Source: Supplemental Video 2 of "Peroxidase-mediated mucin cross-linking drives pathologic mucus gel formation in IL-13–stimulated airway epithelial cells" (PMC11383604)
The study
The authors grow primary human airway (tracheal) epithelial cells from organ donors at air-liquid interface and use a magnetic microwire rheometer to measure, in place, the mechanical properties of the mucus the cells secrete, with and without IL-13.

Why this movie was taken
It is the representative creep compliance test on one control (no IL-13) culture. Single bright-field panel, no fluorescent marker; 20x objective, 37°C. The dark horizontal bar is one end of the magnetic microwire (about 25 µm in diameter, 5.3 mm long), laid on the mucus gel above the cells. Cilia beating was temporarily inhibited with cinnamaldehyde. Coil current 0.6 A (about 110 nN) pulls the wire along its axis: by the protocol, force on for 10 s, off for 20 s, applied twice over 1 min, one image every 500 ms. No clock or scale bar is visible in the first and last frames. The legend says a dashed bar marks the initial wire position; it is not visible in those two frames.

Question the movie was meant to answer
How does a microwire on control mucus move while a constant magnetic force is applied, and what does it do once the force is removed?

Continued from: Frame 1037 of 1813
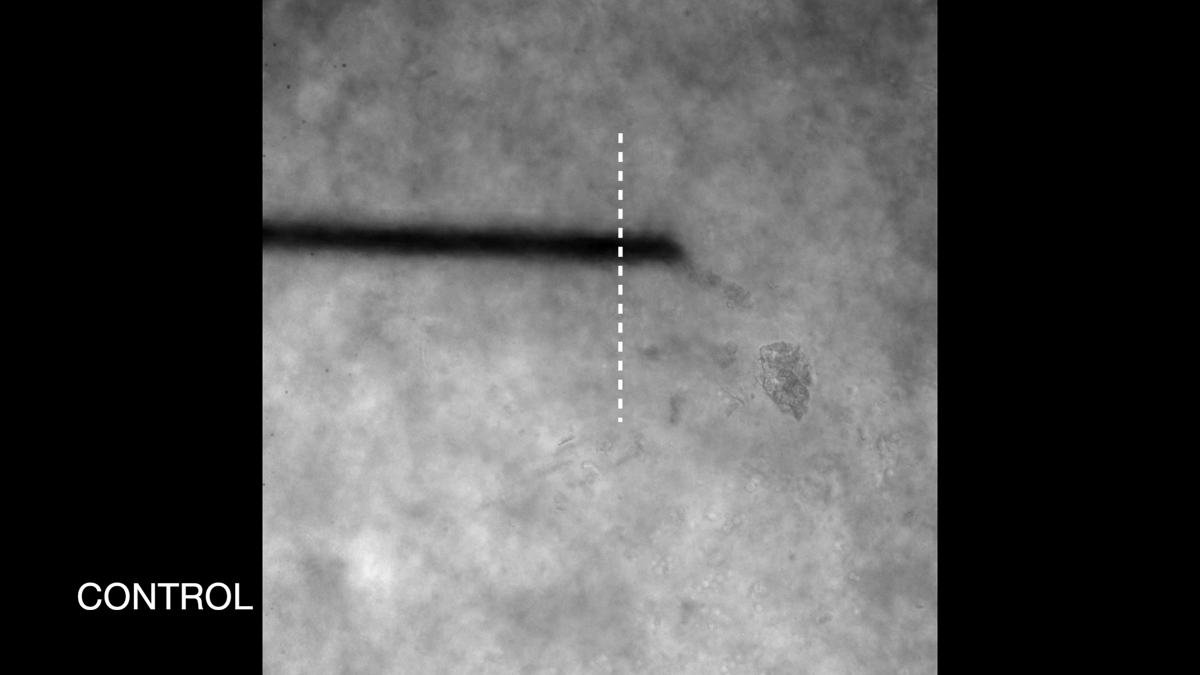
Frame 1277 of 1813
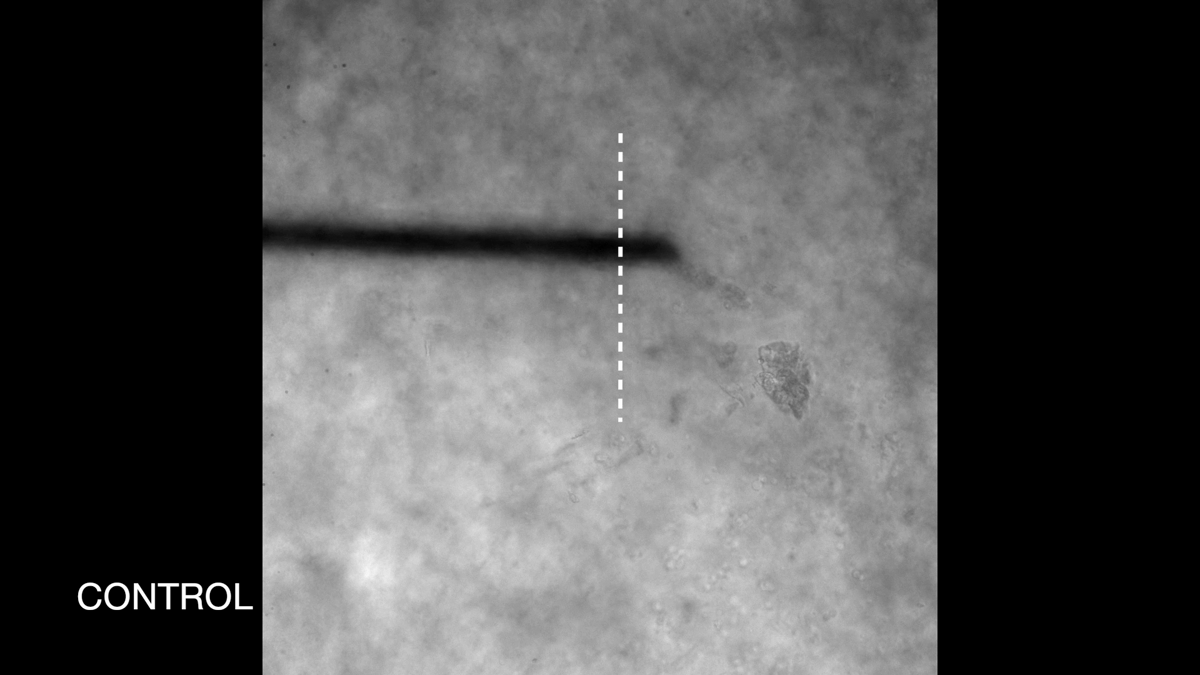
The mucus gel has nearly stopped recovering and is settling into a new resting position. The wire's tip has crept back only about 0.15 diameter, roughly 4 µm in 8 s if playback is even, against 38 µm in the preceding interval of equal length, and it was still by the end. About 17 s after the apparent release, nearly 70% of the pull's displacement has been recovered, and the tip rests about 1.8 diameters past its reference line.

This plateau suggests that most of the stored elastic tension is spent. The unrecovered part is probably flow from entanglements that slipped, or weak mucin contacts that broke and re-formed during the pull. Very slow elastic recovery, or forward background drift cancelling a weak recoil, could also contribute.

The large clump moved back by less than a micrometre, and the tip-side strand's far end by a few micrometres at most, so the surrounding gel has settled along with the wire. No second pull is visible yet.

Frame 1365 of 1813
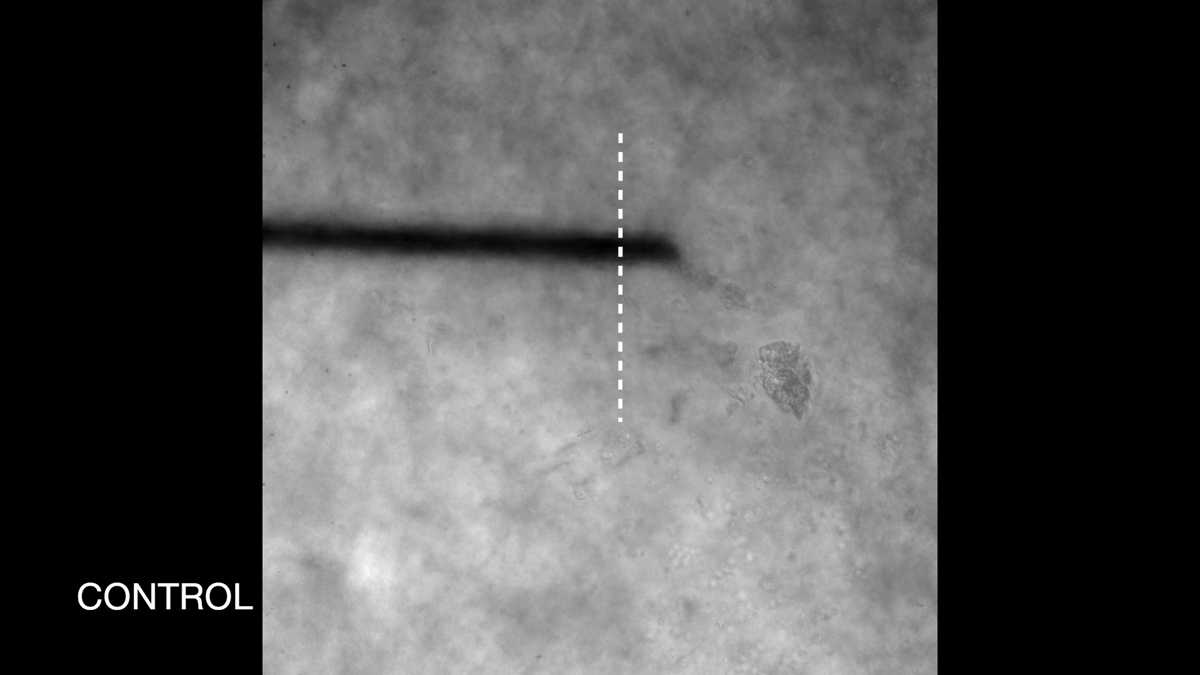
The mucus gel has settled: over about 3 s, if playback is even, the wire's tip has not measurably moved and still rests about 1.8 diameters past its reference line. The slow recoil seen in the previous interval has therefore fallen below what these frames can resolve, about 20 s after the apparent release.

This strengthens the reading that most of the recoverable stretch in the mucin network has been spent, and that the remaining third or so of the displacement is mainly flow from slipped entanglements or re-formed contacts. A weak recoil balanced by slow forward drift is still possible: the large clump crept forward by about half a micrometre while the tip stood still, as if the gel's earlier drift continued at a low rate.

By the protocol's timing, the second pull should be imminent, but it has not visibly begun. It will start from this shifted resting position.

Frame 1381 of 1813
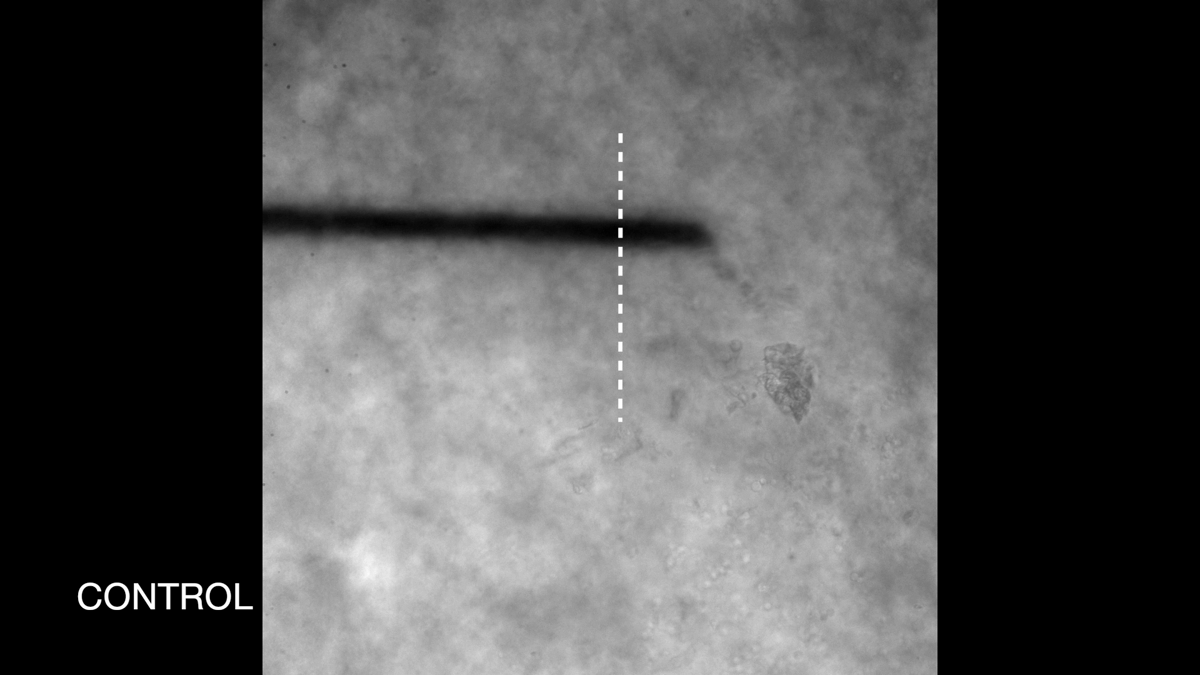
The mucus gel is being loaded again and has started to shear. Its wire tip has advanced about one diameter, roughly 25 µm in about 0.5 s if playback is even, to about 2.8 diameters past the reference line. This comes about 20 s after the apparent release, matching the protocol's second pull.

The starting speed is close to that of the first pull, so the gel shows no obvious early softening or stiffening. The slipped entanglements have therefore probably re-formed into a comparable network, although one short interval cannot establish its full compliance.

Strain again fades away from the wire: the large clump has moved only about 6% as far as the tip, while the epithelial mottling has stayed put. The tip-side strand has swung more crosswise because its far end lags. The wire also shifted sideways by about half a diameter without obvious rotation, which suggests the off-axis part of the pull has returned with the force.

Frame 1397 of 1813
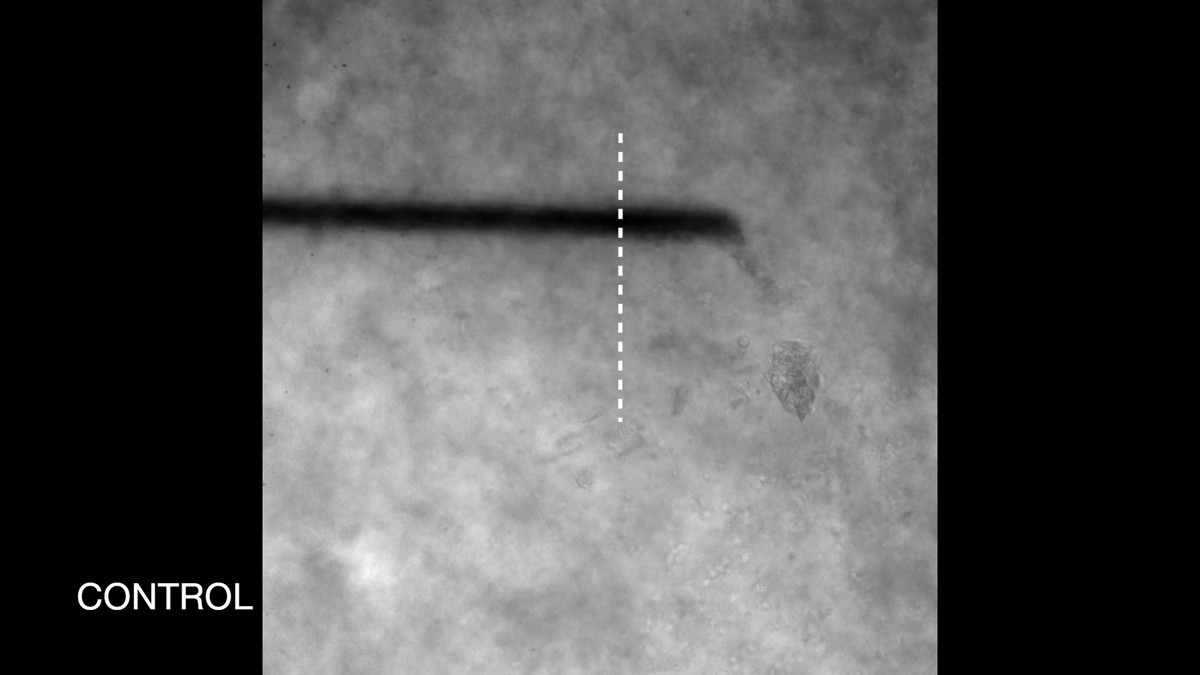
The mucus gel is still shearing quickly under the second pull. Its wire tip has advanced about another 0.9 diameter, roughly 23 µm in 0.5 s if playback is even, and now sits about 3.8 diameters past the reference line. The gel has yielded about 48 µm in roughly the first second, close to the 45 µm of the first pull. This strengthens the view that its early compliance was largely preserved, so the first pull probably rearranged entanglements without clearly weakening the mucin network. Exact loading onset is unseen, so modest softening or stiffening, or slight slowing between intervals, could be hidden.

Strain is spreading outward: the large clump moved about a fifth as far as the tip, up from about 6%, and small flecks nearby followed, while the epithelial mottling stayed put. The strand's far end moved about two-thirds as far as the tip, leaving the strand more crosswise, again consistent with shear beside the wire. The wire also shifted about a third of a diameter sideways, and the nearby clump and flecks shifted slightly the same way, suggesting that the gel shares the off-axis load.

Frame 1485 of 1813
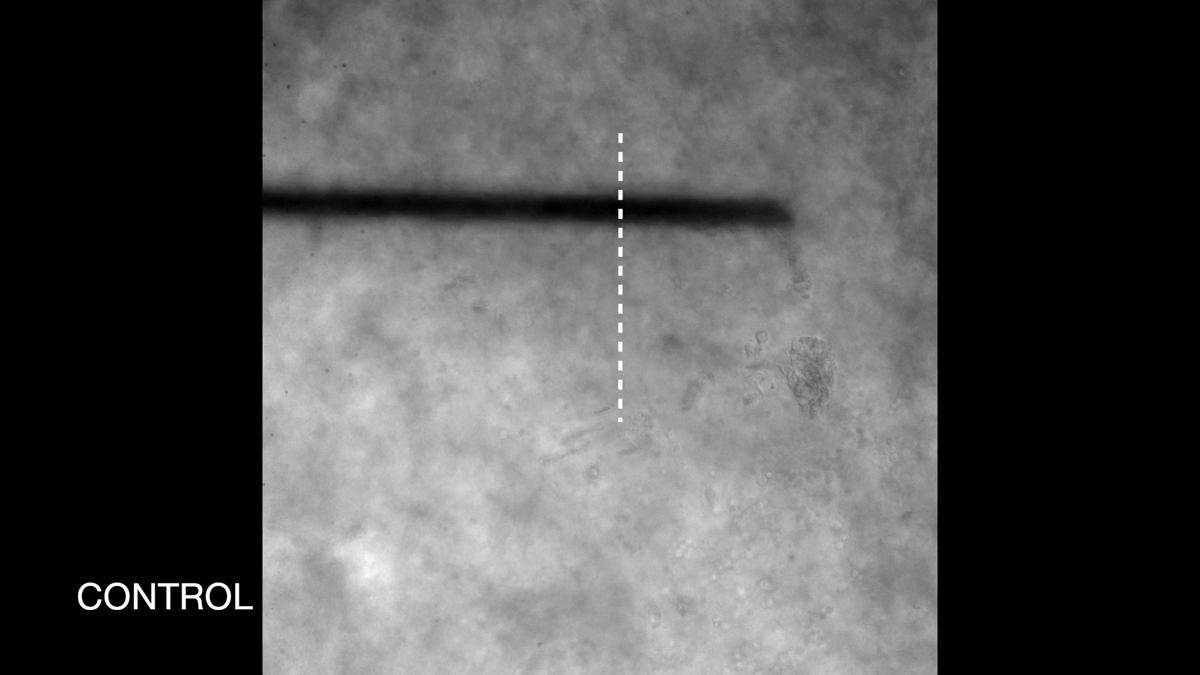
The mucus gel is still yielding to the second pull, but its creep is slowing as in the first. The wire's tip has advanced about another 1.75 diameters, roughly 44 µm in 3 s if playback is even, and its speed has dropped to about a quarter of that at the start. The first pull gave about 42 µm over a similar stage, so the repeated loading has left the gel's creep response largely intact: stretched mucins are again probably taking up the load while entanglements slip. The tip has already reached about 5.5 diameters past its reference line, roughly the first pull's peak, because this pull began from the unrecovered displacement.

Strain keeps spreading through the gel. The large clump moved a little over a quarter as far as the tip, up from a fifth, and a smaller clump farther from the wire nearly a fifth, while the epithelial mottling stayed put. The strand's far end lags, leaving it nearly crosswise, as expected from shear. The wire and clump also drifted slightly sideways together.

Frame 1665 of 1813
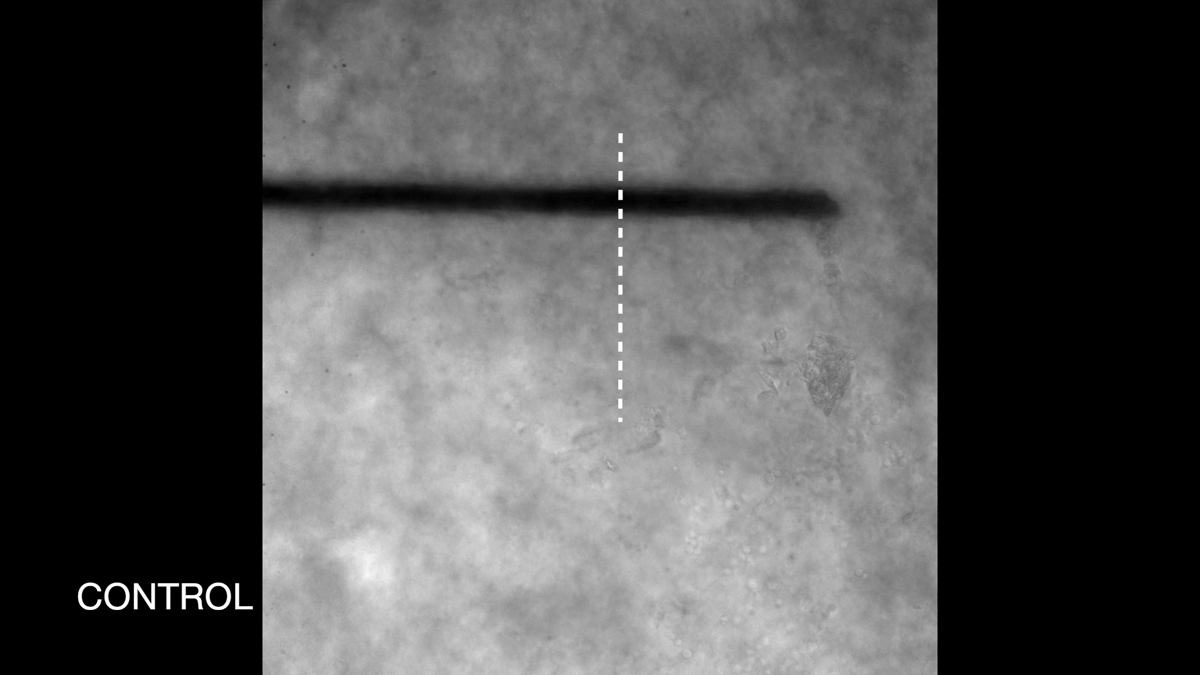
The mucus gel is still creeping under the second pull, more slowly and without recoil. Its wire tip has advanced about another 1.6 diameters, roughly 40 µm in 6 s if playback is even, with slightly less gained in the second half. The tip is now about 7 diameters past its reference line, but this pull's own displacement is about 132 µm, against roughly 129 µm for the first. The greater reach therefore comes almost entirely from unrecovered displacement: the mucin network has probably regained its original creep response, with any softening or stiffening within measurement error.

The large clump moved about a third as far as the tip, up from a little over a quarter, while the epithelial mottling stayed put, so strain is again spreading through connected gel. The strand's far end followed about 60% as far and was drawn sideways with the wire, suggesting continued attachment. The wire has turned by up to about one degree during this pull; over its 5.3 mm length, so small a pivot could account for much of the sideways shift at this end. About 10 s into this pull, release should be imminent.

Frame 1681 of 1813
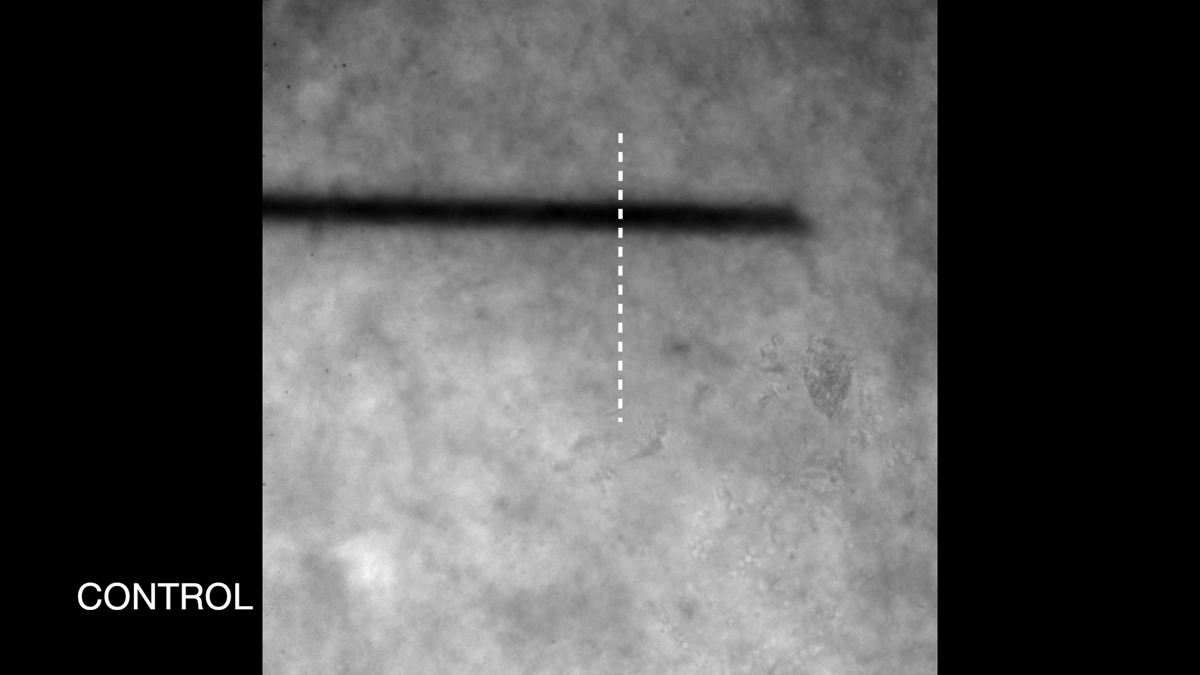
The mucus gel is springing back again: its wire tip retreated about 1.15 diameters, roughly 29 µm, within one 0.5 s imaging step. The reversal comes about 10 s after the second pull began, so the magnet has probably just switched off, leaving stretched mucins to drag the wire back.

This snap matches the 27 µm after the first release and already returns about a fifth of this pull's displacement, the same share as before. The network thus still stores elastic energy after one cycle of flow and recovery, which supports reversible rearrangement over progressive breakdown.

The wire also shifted sideways by about half a diameter, as at the first release, consistent with off-axis stress relaxing. The large clump has not yet moved back, so recovery again seems to begin beside the wire, but a focus change has blurred the strand too much to track its lag.

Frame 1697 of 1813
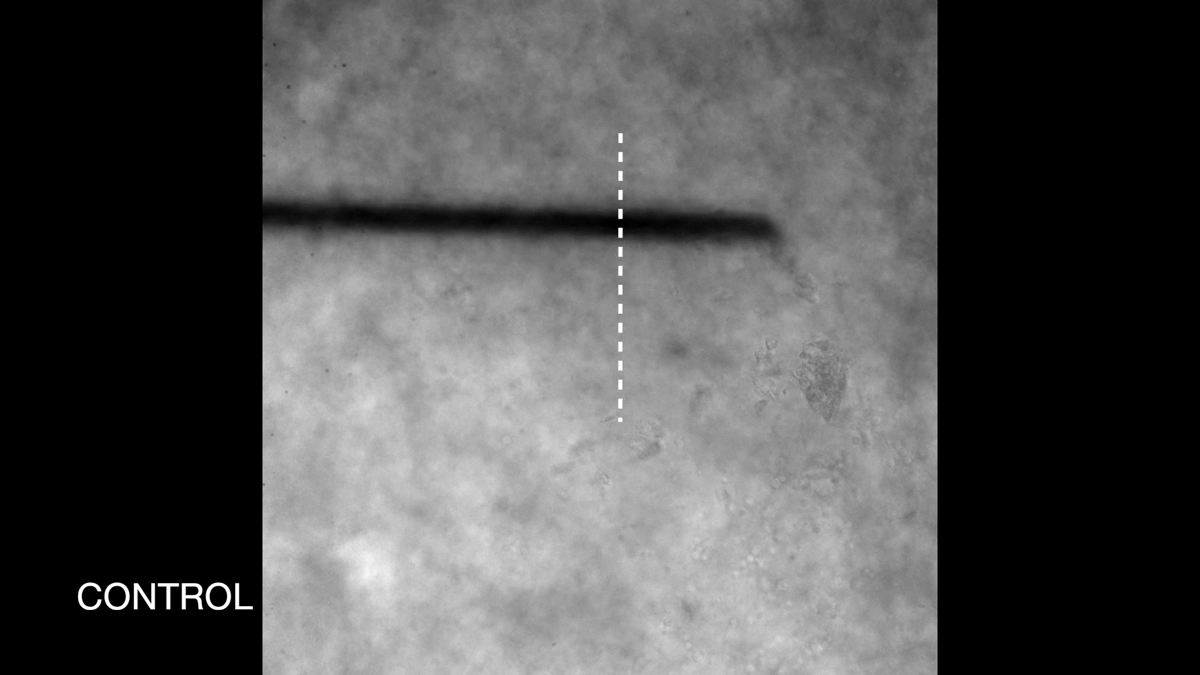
The mucus gel keeps recoiling after the second release: the wire's tip has retreated about another 0.9 diameter, roughly 23 µm in 0.5 s if playback is even. Nearly 40% of this pull's displacement is now recovered, slightly more than at the same stage after the first release. The mucin network therefore returns its stored energy at much the same pace, with no sign so far that repeated loading has broken it down. The tip still rests about five diameters past its reference line, partly because the second pull began from unrecovered displacement.

Farther gel has joined the return: the large clump moved back about a sixth as far as the tip, as it did in the first recoil, while the epithelial mottling stayed put. The strand is visible again, trailing obliquely from the tip with its far end lagging, which suggests it is still attached and that gel beside the wire remains sheared. The wire also shifted about a quarter of a diameter sideways, consistent with continued off-axis relaxation.

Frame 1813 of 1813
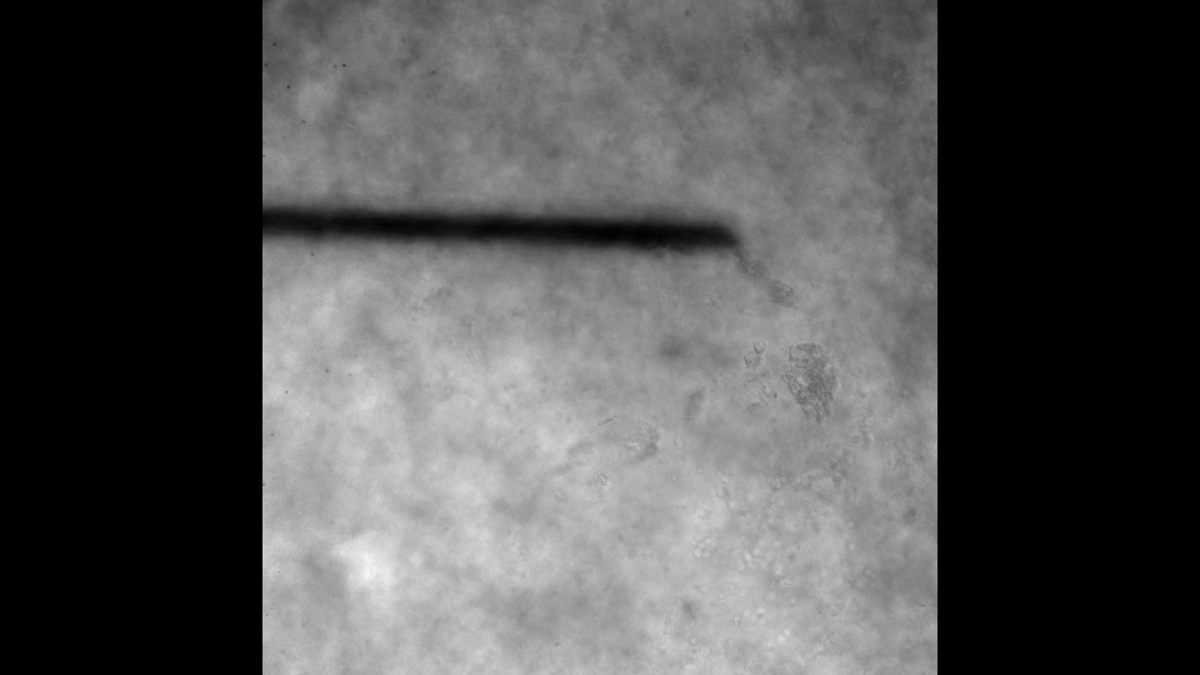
The mucus gel is still recovering as the movie ends, with its recoil fading just as it did after the first release. The wire's tip has retreated about another 1.4 diameters, roughly 34 µm in 4 s if playback is even, with over half of this in the first third and only a few micrometres near the end. About 65% of the second pull's displacement has returned some 4 to 5 s after release, against about 60% at the same point of the first cycle.

The large clump moved back about a quarter as far as the tip, a larger share than before, while the epithelial mottling stayed put. The strand swung toward the wire's axis as its far end lagged, so farther gel is again catching up.

The tip ends about 3.7 diameters beyond its original mark. Slipped or re-formed mucin contacts, with some forward drift of the gel, probably leave displacement that accumulates across pulls, although the second plateau is not shown. The gel behaved as a viscoelastic network: stretching stored energy, flow left a residue, and one cycle caused no obvious weakening.

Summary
Airway epithelial cells secrete mucins that form a hydrated, entangled gel above the cilia. The magnetic wire shears this gel; stretched mucins store energy, while slipping entanglements let it flow. Times assume even playback over 60 s, and distances use the wire's 25 µm diameter as the scale.

The gel only drifted slowly forward, by about 6 µm, for some 16 s. The first pull then moved the wire's tip about 45 µm in 1 s and about 129 µm in 10 s, at a falling speed, and nearby gel followed less with distance. At about 26 s the gel recoiled abruptly, then slowly, and by 42 to 45 s it had settled with nearly 70% recovered. The second pull, from about 46 to 56 s, gave about 132 µm from this shifted start. The gel recoiled again and had recovered about 65% at the end, with the tip about 3.7 diameters past its mark. Mucins probably re-formed contacts between pulls.

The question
Under constant force, control mucus let the wire move quickly at first and then creep more slowly, its speed levelling near 6 µm per second without reaching a plateau in 10 s (frames 497 to 769, and 1381 to 1665). When the pull ended, the wire sprang back at once, then recovered slowly and stopped short of its start (frames 781 to 1365); the second recoil followed the same course as far as it is shown (frames 1681 to 1813). Control mucus is therefore viscoelastic, with a large elastic part and some lasting flow.

The movie answers this clearly in kind, but only partly in amount. Force timing is inferred from motion. Background drift, if it kept its rate from before the pull, could supply about a quarter of the first residue. The second recovery is cut off after about 5 s. The movie cannot show any IL-13 effect.

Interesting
1. Farther gel recovered proportionally less than gel at the wire, and began its return one image later. The large clump had moved about a quarter as far as the tip at frame 589, but kept about half the tip's net displacement at frames 1037 and 1813. The gel may slip as a sheet over the epithelium. I am moderately sure of the pattern; drift could explain part of it, perhaps 40% of the clump's residue. Test: track beads at several depths, with and without force.

2. The second pull repeated the first within a few per cent and recoiled at least as well, suggesting that mucin contacts re-form within about 20 s. Confidence is low to moderate, from one wire and two pulls. Test: vary the rest time, use many pulls, and compare with a disulfide reducer.

3. A strand at the tip swung and lagged but appeared to stay attached. It could be a mucin strand that carries local load, or adherent debris. Confidence is low. Test: label MUC5B and MUC5AC live, and map strain around strands.

